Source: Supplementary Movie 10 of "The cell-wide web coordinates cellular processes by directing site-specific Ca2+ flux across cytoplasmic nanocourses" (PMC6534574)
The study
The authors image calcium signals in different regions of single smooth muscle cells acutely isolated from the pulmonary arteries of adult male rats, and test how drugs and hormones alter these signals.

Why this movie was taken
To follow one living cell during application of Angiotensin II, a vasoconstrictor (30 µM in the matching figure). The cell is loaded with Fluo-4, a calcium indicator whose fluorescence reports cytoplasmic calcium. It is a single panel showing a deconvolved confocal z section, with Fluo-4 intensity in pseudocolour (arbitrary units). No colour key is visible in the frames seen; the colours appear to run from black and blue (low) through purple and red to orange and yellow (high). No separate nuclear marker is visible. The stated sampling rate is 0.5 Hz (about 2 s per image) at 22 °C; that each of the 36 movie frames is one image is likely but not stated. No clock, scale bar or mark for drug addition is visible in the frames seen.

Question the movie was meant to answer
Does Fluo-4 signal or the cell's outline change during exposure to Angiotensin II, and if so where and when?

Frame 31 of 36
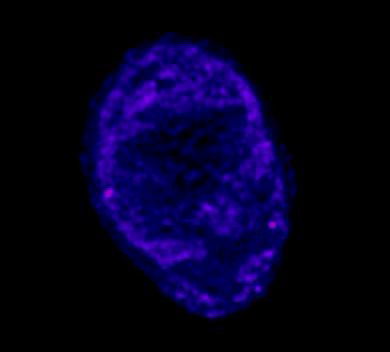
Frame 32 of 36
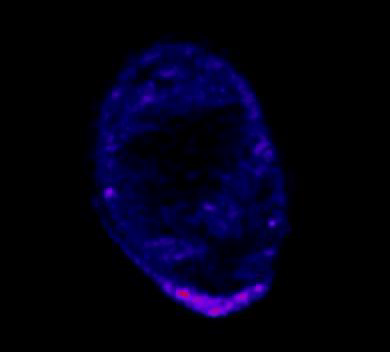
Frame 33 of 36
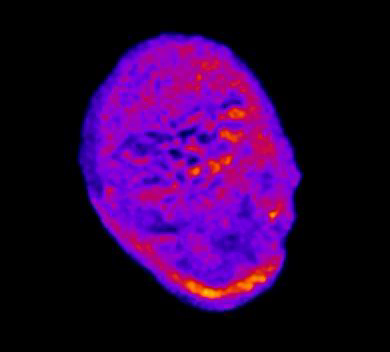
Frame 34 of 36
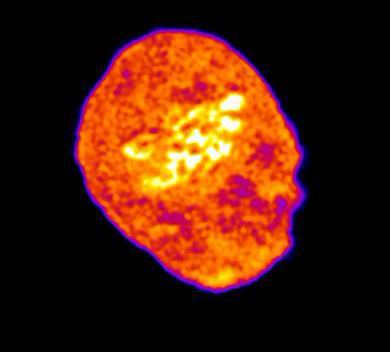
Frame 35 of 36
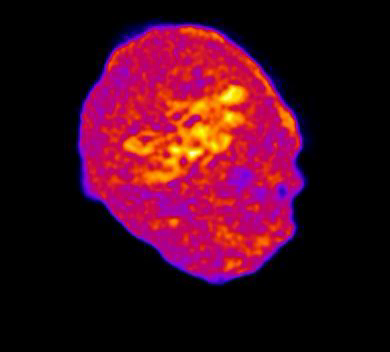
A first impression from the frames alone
The first calcium crescent lies where the cell is about to withdraw, and the dimming is deepest where signal will peak: local trigger or processing shadow. Seen: in frames 31-32 Fluo-4 signal falls over most of the cell and deepest centrally, while frame 32 shows a bright crescent only at the narrower pole. By frame 34 that pole has drawn in past much of the crescent, and the centre has become brightest. Inference A: subplasmalemmal release at this pole starts the wave and contracts its own cortex first, so early calcium predicts local retraction. Inference B: deconvolution or filtering across successive images (time treated like depth) subtracts the coming bright frames from earlier ones. That would carve out a shadow shaped like the later cell and spare only the strip the later cell does not cover. On B, calcium may already have been rising everywhere in frame 32. The two readings give opposite accounts of the wave's origin.

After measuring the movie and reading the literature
Pre-wave calcium dip may be a processing shadow
In one cell, just before calcium surges and the cell contracts, the movie goes dark except for a bright rim at one end; that rim lies entirely in the strip the cell vacates two frames later, which suggests image processing mixed neighbouring time points, but a noise test speaks against this and only the raw images can settle it.

Two things limit this report. The raw frames that would decide it are not available, and the one indirect test of the processing explanation went against it. All of it rests on one cell and one contraction.

What is seen: for thirty frames the cell fades slowly. Then over two frames, about four seconds, nuclear-region signal falls from 30 to 5 display units and cytoplasm from 32 to 10, while a crescent at the narrow pole brightens to about 1.5 times baseline. By frame 34 the cell is bright everywhere, brightest centrally, and the pole has drawn in 20-28 pixels.

The paper reports this. It says the wave follows a rapid fall everywhere except at the point of initiation, and suggests that Angiotensin II first loads the store; Fig. 6 shows and plots this cell. A later review by an author repeats it. What I did not find reported is the geometry. All 1458 crescent pixels lie in ground vacated by frame 34, and frame 32 drops to a flat floor within a few pixels of the outline the cell takes two frames later, where frame 30 has no boundary. Release that stops at a future outline is odd; a shadow cast by the later image would do so.

Could processing do it? From simulated images with no dip and no local source, Richardson-Lucy deconvolution with time treated as depth produced a dim frame 32, a polar crescent and an overshoot at frame 34. Frame-by-frame deconvolution produced none. The Methods list a 150 nm z setting for this imaging.

Against it: the authors told reviewers that deconvolution was 2D. Noise in the quiet frames is almost independent from frame to frame; simulated kernels that fit that noise dip by only about 12%, and kernels wide enough for the crescent predict strong coupling. No setting reproduced the full depth, and most wide ones add earlier ringing the movie lacks. Inside the cell, the shadow's offset falls between what processing and what real tissue movement predict. Frame 33's pole ridge is brighter than in most simulations, so a real polar signal may remain.

I put a processing shadow at about 50%, a real fall with a local trigger at 30%, and focus or background handling at 20%. The mechanism is untested. None of five other movies opened was seen to contain an abrupt contraction, so repetition was not testable. For this cell, the store pre-loading idea and the wave's origin should wait for raw frames 29-34 or single-image deconvolution.

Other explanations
A. Real calcium fall plus local release at the pole that contracts first (authors' store pre-loading). About 30%. For: stated 2D processing; near-white noise; bright pole ridge in frame 33; frame-34 match also expected if stores that load most release most. Against: does not explain why release stops near the outline the cell adopts two frames later.
A+B. A real early pole signal with its edge and the dark interior altered by processing; cannot be separated from the two above for the crescent.
C. Focus shift or lift at the start of contraction. About 12%. For: frame 31 dims everywhere. Against: texture of 31-32 stays matched to the frames before (0.71-0.82 at 0-1 px shift), and it does not predict sparing of the vacated strip.
D. Per-image background subtraction or rescaling. About 8%. For: the drop is close to constant (25 of 30 nuclear, 22 of 32 cytoplasm). Against: does not by itself brighten the pole to 1.5x.
E. Movie compression or display. Unlikely: the paper's figure shows the same images.

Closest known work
Nearest: PMC6534574 (source, opened): same dip and crescent in the same cell, taken as SR pre-loading and wave origin. Left as new: only the match of the crescent to ground vacated by frame 34 in this cell, and the doubt it raises.
PMC7587525 (opened; author review): calls the fall surprising, repeats pre-loading and discusses the initiation site; no processing origin in passages read.
PMC3567057 (opened): SR calcium rises briefly at the start site before endothelin-1 waves in smooth muscle; supports pre-loading in principle, but at the origin and front, whereas here the origin is spared.
PMC5553083 (not opened; abstract): Huygens can erase weak confocal structures; related caution, not time coupling.
Two searches on deconvolution artefacts returned no paper whose title or opening describes time deconvolved as depth.

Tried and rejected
Fine-detail anticorrelation of frames 33 and 34 (-0.38 at zero shift) looked like an imprint, but quasi-periodic texture plus about 10 px of movement gives positive peaks of similar size, so I dropped it. Detail in frame 32 is only weakly negative against frame 34 (-0.12). Temporal autocorrelation in Movies 3 and 7 (-0.21 to -0.24, -0.50) departs from white, but a slow AR(1) signal gives values not far off; Movie 6 red departs a little (-0.26, -0.42), green less (-0.33, -0.33), so this does not show coupling. Movies 8 and 9 are surface renderings and were not measured.

